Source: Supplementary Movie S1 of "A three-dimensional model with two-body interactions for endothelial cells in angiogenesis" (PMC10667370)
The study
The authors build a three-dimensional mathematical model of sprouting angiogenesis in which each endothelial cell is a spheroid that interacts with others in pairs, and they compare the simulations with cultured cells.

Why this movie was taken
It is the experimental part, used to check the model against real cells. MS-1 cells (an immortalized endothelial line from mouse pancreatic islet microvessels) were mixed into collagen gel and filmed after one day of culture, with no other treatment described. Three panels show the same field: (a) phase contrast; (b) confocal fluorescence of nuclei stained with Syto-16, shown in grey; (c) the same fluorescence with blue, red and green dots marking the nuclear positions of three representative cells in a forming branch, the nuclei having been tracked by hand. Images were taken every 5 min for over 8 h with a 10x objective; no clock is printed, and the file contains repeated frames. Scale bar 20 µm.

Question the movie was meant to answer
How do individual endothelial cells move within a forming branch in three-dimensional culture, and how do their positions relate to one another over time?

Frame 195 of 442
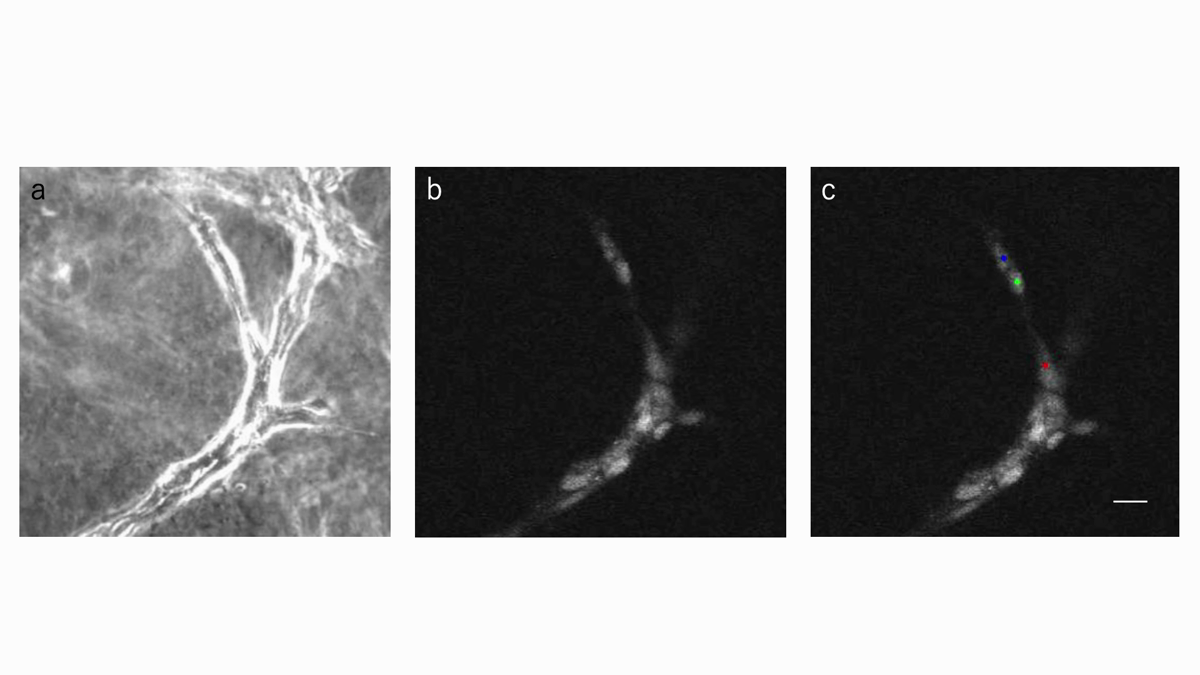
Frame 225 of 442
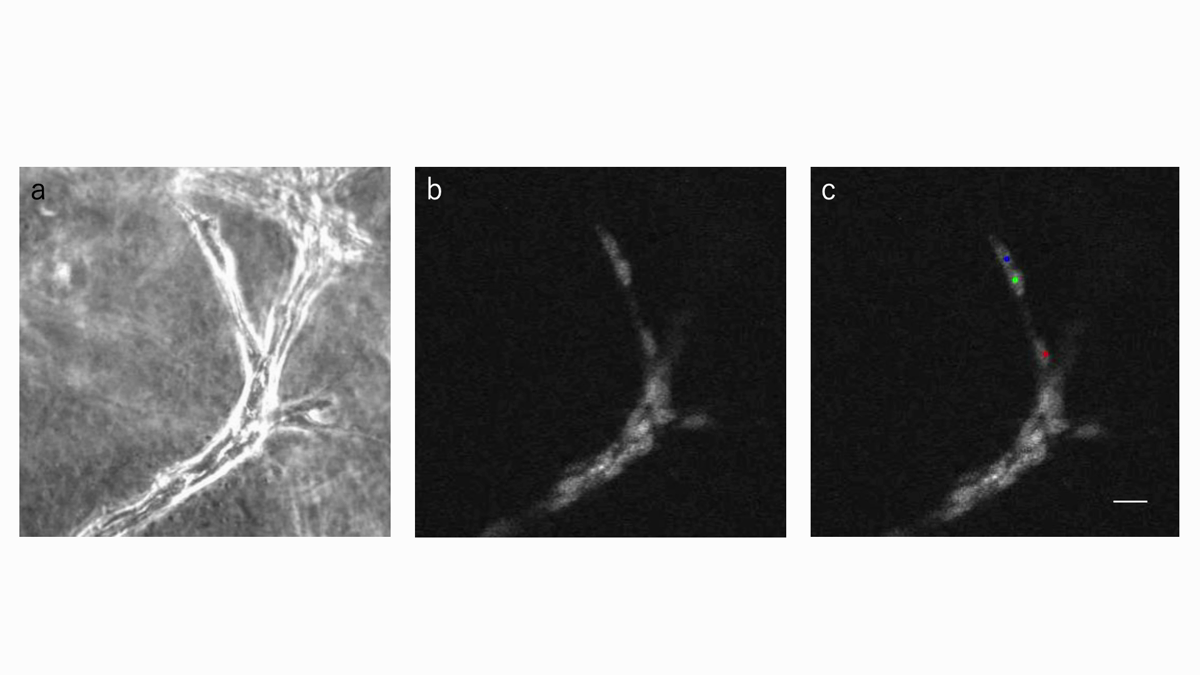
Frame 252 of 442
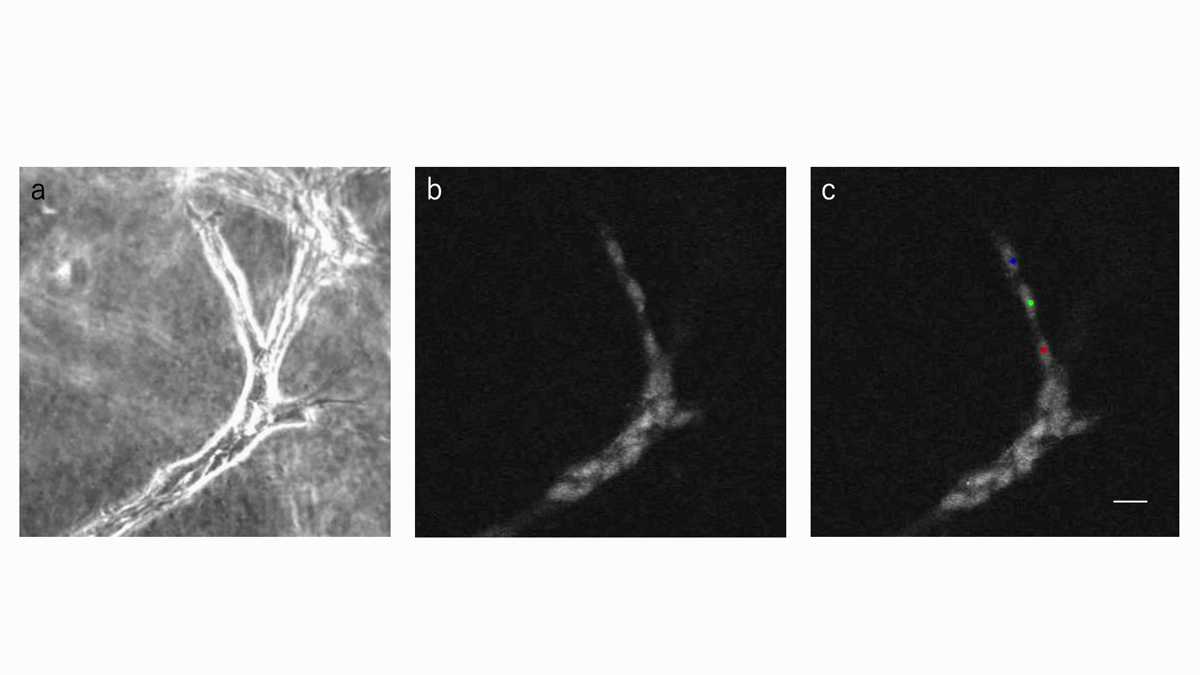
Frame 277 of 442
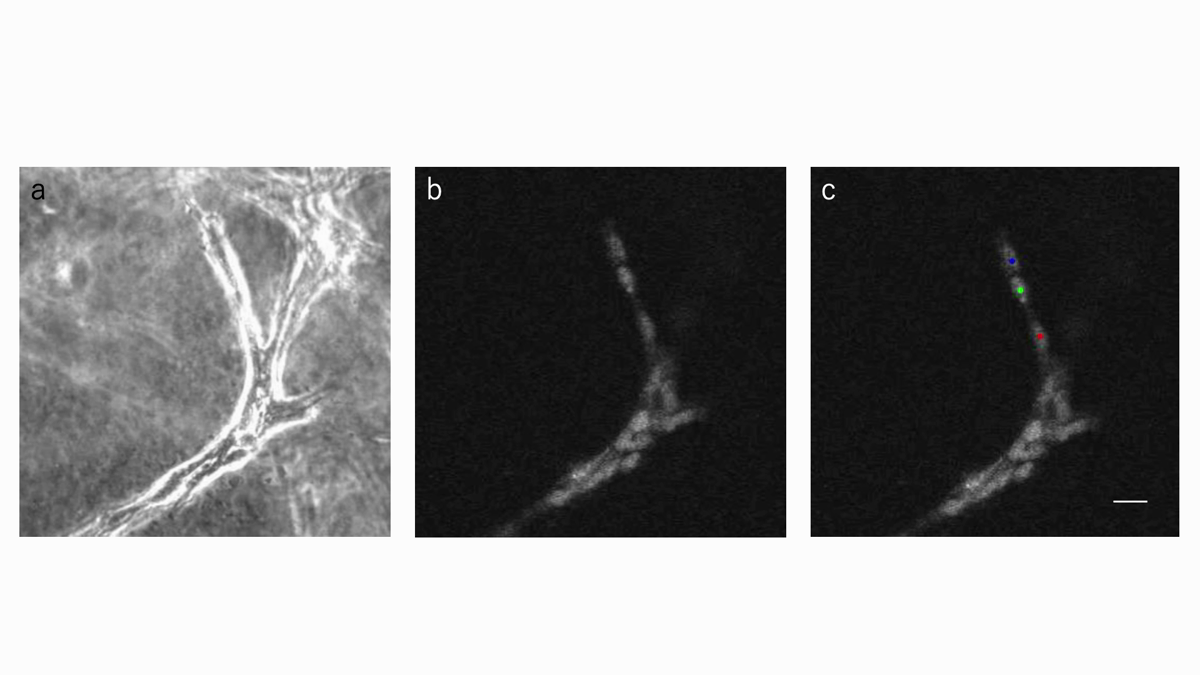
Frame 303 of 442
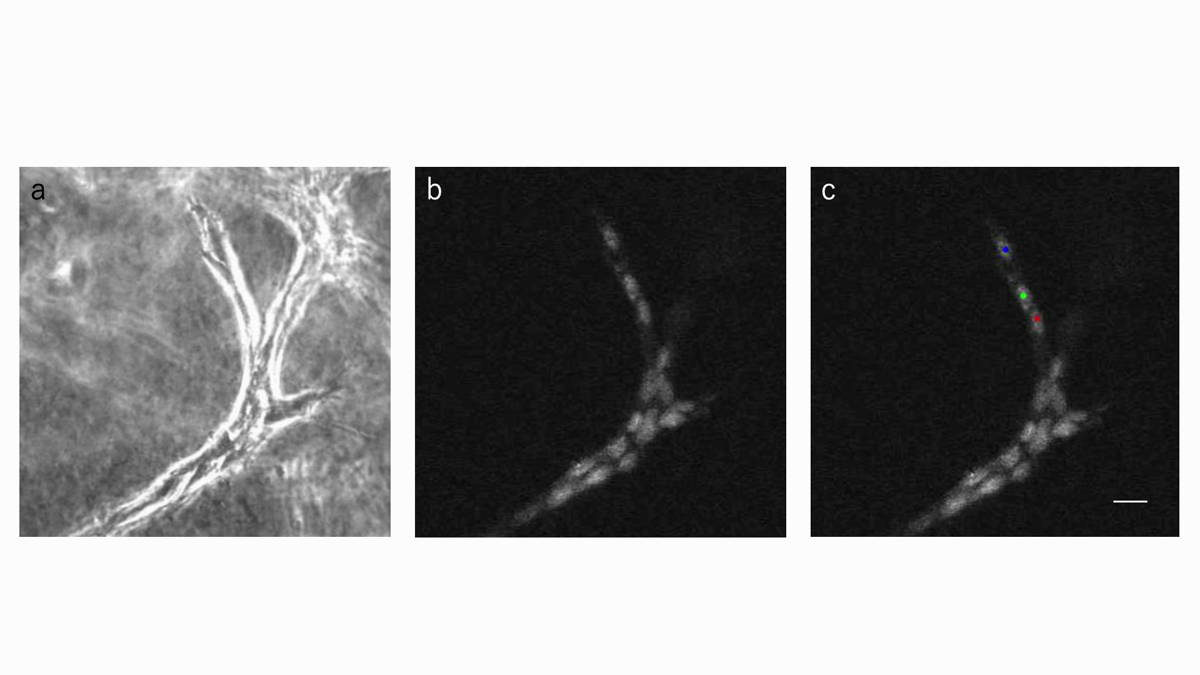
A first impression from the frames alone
A nucleus-poor gap appears to pass backward along the branch without breaking it. Seen: around frames 187-225 a long, thin, dim neck separates the two front nuclei from the third and the stalk. The third nucleus then climbs through it, and by about 277-364 the depleted stretch lies behind the third nucleus, leaving the tracked trio as a cluster ahead of the stalk nuclei. It fills from about 374 onward as tracked and stalk nuclei enter it. Inference: cell density may behave like a travelling rarefaction, with each cell detaching from the crowd behind and joining the group ahead. A sequence like this would test whether pairwise attraction and repulsion alone can reproduce it. Two unrelated gaps are also possible.

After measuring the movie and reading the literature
One cell crosses; an empty stretch opens behind
In one growing strand of blood-vessel cells, an empty stretch closed in front of a cell moving toward the tip and a separate one opened behind it, so the gap seems to move backward, but one strand cannot show whether this is a wave or ordinary shuffling of cells.

Three front nuclei of one endothelial branch in collagen were tracked by hand. The first reader saw a nucleus-poor stretch that seemed to pass backward without breaking the branch, and asked whether density travels as a rarefaction. This cannot be decided here: there is one branch, no other movie, no z-stack, and the stalk nuclei were not tracked.

The dim stretches are real. Over 101 distinct images with little drift and a steady background, a kymograph shows two deep gaps. The first lies between green and red in frames 178-286 and reaches 47 µm. The second lies behind red in frames 291-386 and reaches 25 µm. The strand stays joined by a thin neck, and phase contrast narrows at both gaps. Out-of-focus nuclei are unlikely in the first gap, which is darker than a visibly defocused side branch. They are less firmly excluded in the second, and signal ahead of the first gap did fall by up to 26%.

It is not one gap gliding backward. Red separates the two, and the large backward step, from 43 to 69 µm, comes when red passes. While present, each gap drifts toward the tip overall, though the first moved stalkward for part of the time. The first gap opened because green went forward and red went back into the crowd, each 18 µm, and the second filled partly from the front as blue fell back. These movements suit ordinary to-and-fro cell mixing. Random tracks made from the same steps give a backward exchange of large gaps in 34-40% of runs, and a forward one in 29-37%.

Some measurements favour the wave. A third, shallower gap appears deeper in the stalk, near 90 µm, just as the second ends, and the signal there is that low at no other time. The late order is therefore backward three times. Two or more backward exchanges occur in only 11-13% of random runs, but the real tracks also contain a forward one, and the random tracks do not include the stalk nuclei.

I favour ordinary mixing at about 0.78 and a travelling rarefaction at 0.13. The cause is untested, and I did not run the published model.

The 2019 paper from the same group describes the forward and backward motion, U-turns and overtaking. The 2023 paper reports cell mixing, and its Fig. 8f shows the second gap without comment. What remains new is the description of successive gaps in one branch, and one pair of nuclei that drew 62 µm apart and closed up again. Several branches in z-stacks with a membrane marker would decide.

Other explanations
(1) Travelling rarefaction, each cell leaving the crowd in turn. FOR: gaps 1, 2 and 3 follow one another backward, with gap 3 unique in the movie at its position. AGAINST: both deep gaps drift net tipward; red moved backward to open gap 1; blue filled gap 2 from the front; earlier spacings ran out of order (2, 0, 1, 2 from the tip) and a weak dim stretch returned at 36-46 µm at images 92-97; random tracks give such an exchange often. One sequence only. About 0.13.
(2) Nuclei out of focus in the necks. No z-stack, so not fully testable. Measured reference: the visibly defocused side branch gives a median of 159-187 at images 30-52 and 89-130 at images 60-64. Gap 1's floor of 30 lies below it. Gap 2's 77-97 overlaps the latest values, so gap 2 is less secure. Also for it: signal ahead of gap 1 ranged 27.7-37.7 units, a fall of 26%, and the first 80 µm fell from 72 to 52 at images 40-48, though red leaving the window can explain the latter. Against: the strand narrows in phase contrast at both gaps at all three thresholds; trio signal in gap 2 held at 43-53. About 0.07.
(3) Drift, bleaching, repeated frames: excluded as cause. About 0.01.
(4) Wrong identities: the gaps are in raw panel b whatever the labels. About 0.01.

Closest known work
Nearest: PMC6594931 (opened), the same group's 2019 study of mouse aortic sprouts with SYTO-16, same microscope and objective. SAME: forward and backward motion, U-turns as a follower nears the tip, overtaking, to-and-fro motion; U-turn cells mean 7-21 µm/h per branch, individuals up to 29, against 21-32 µm/h here; inhomogeneous cell distribution in one branch. DIFFERENT: aortic explants with VEGF, not MS-1; gaps not described in the parts read; fitted attraction at about 8-30 µm. LEFT AS NEW: only the description of three successive gaps in one MS-1 branch and the 62 µm separation.
PMC4654812 (opened in part): simulated sprouts show mixing and overtaking; passages returned do not describe gaps.
PMC5990758 (opened in part): backward velocity waves in cell monolayers with barely visible density waves, about ten times faster than the cells. Same direction; here there is no repeated wave.
PMC10667370: source paper (opened). Searches 14, 15, 18, 19, 20, 23, 24 gave no paper on gaps moving along an endothelial branch; other hits were judged from titles and openings only.

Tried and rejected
Single continuous gap from 175 to 364: rejected; two gaps on either side of red. My own earlier claim that each gap only drifts tipward: corrected, the drift is net and not steady. My earlier view that the third dip is only a weak hint: corrected, it is the lowest signal of the movie at that place for at least 9 consecutive images. My claim that phase contrast narrows only slightly or doubtfully in gap 2: re-measured on many images at three thresholds; it narrows by 3-6 µm against images 66-74. My claim that no whole nucleus's signal was lost: softened, because of the 26% fall. First b-to-c registrations disagreed, so dots in a check are about 10 px off; replaced and re-checked. Image-by-image hop counts (12 backward, 13 forward) were too noisy.

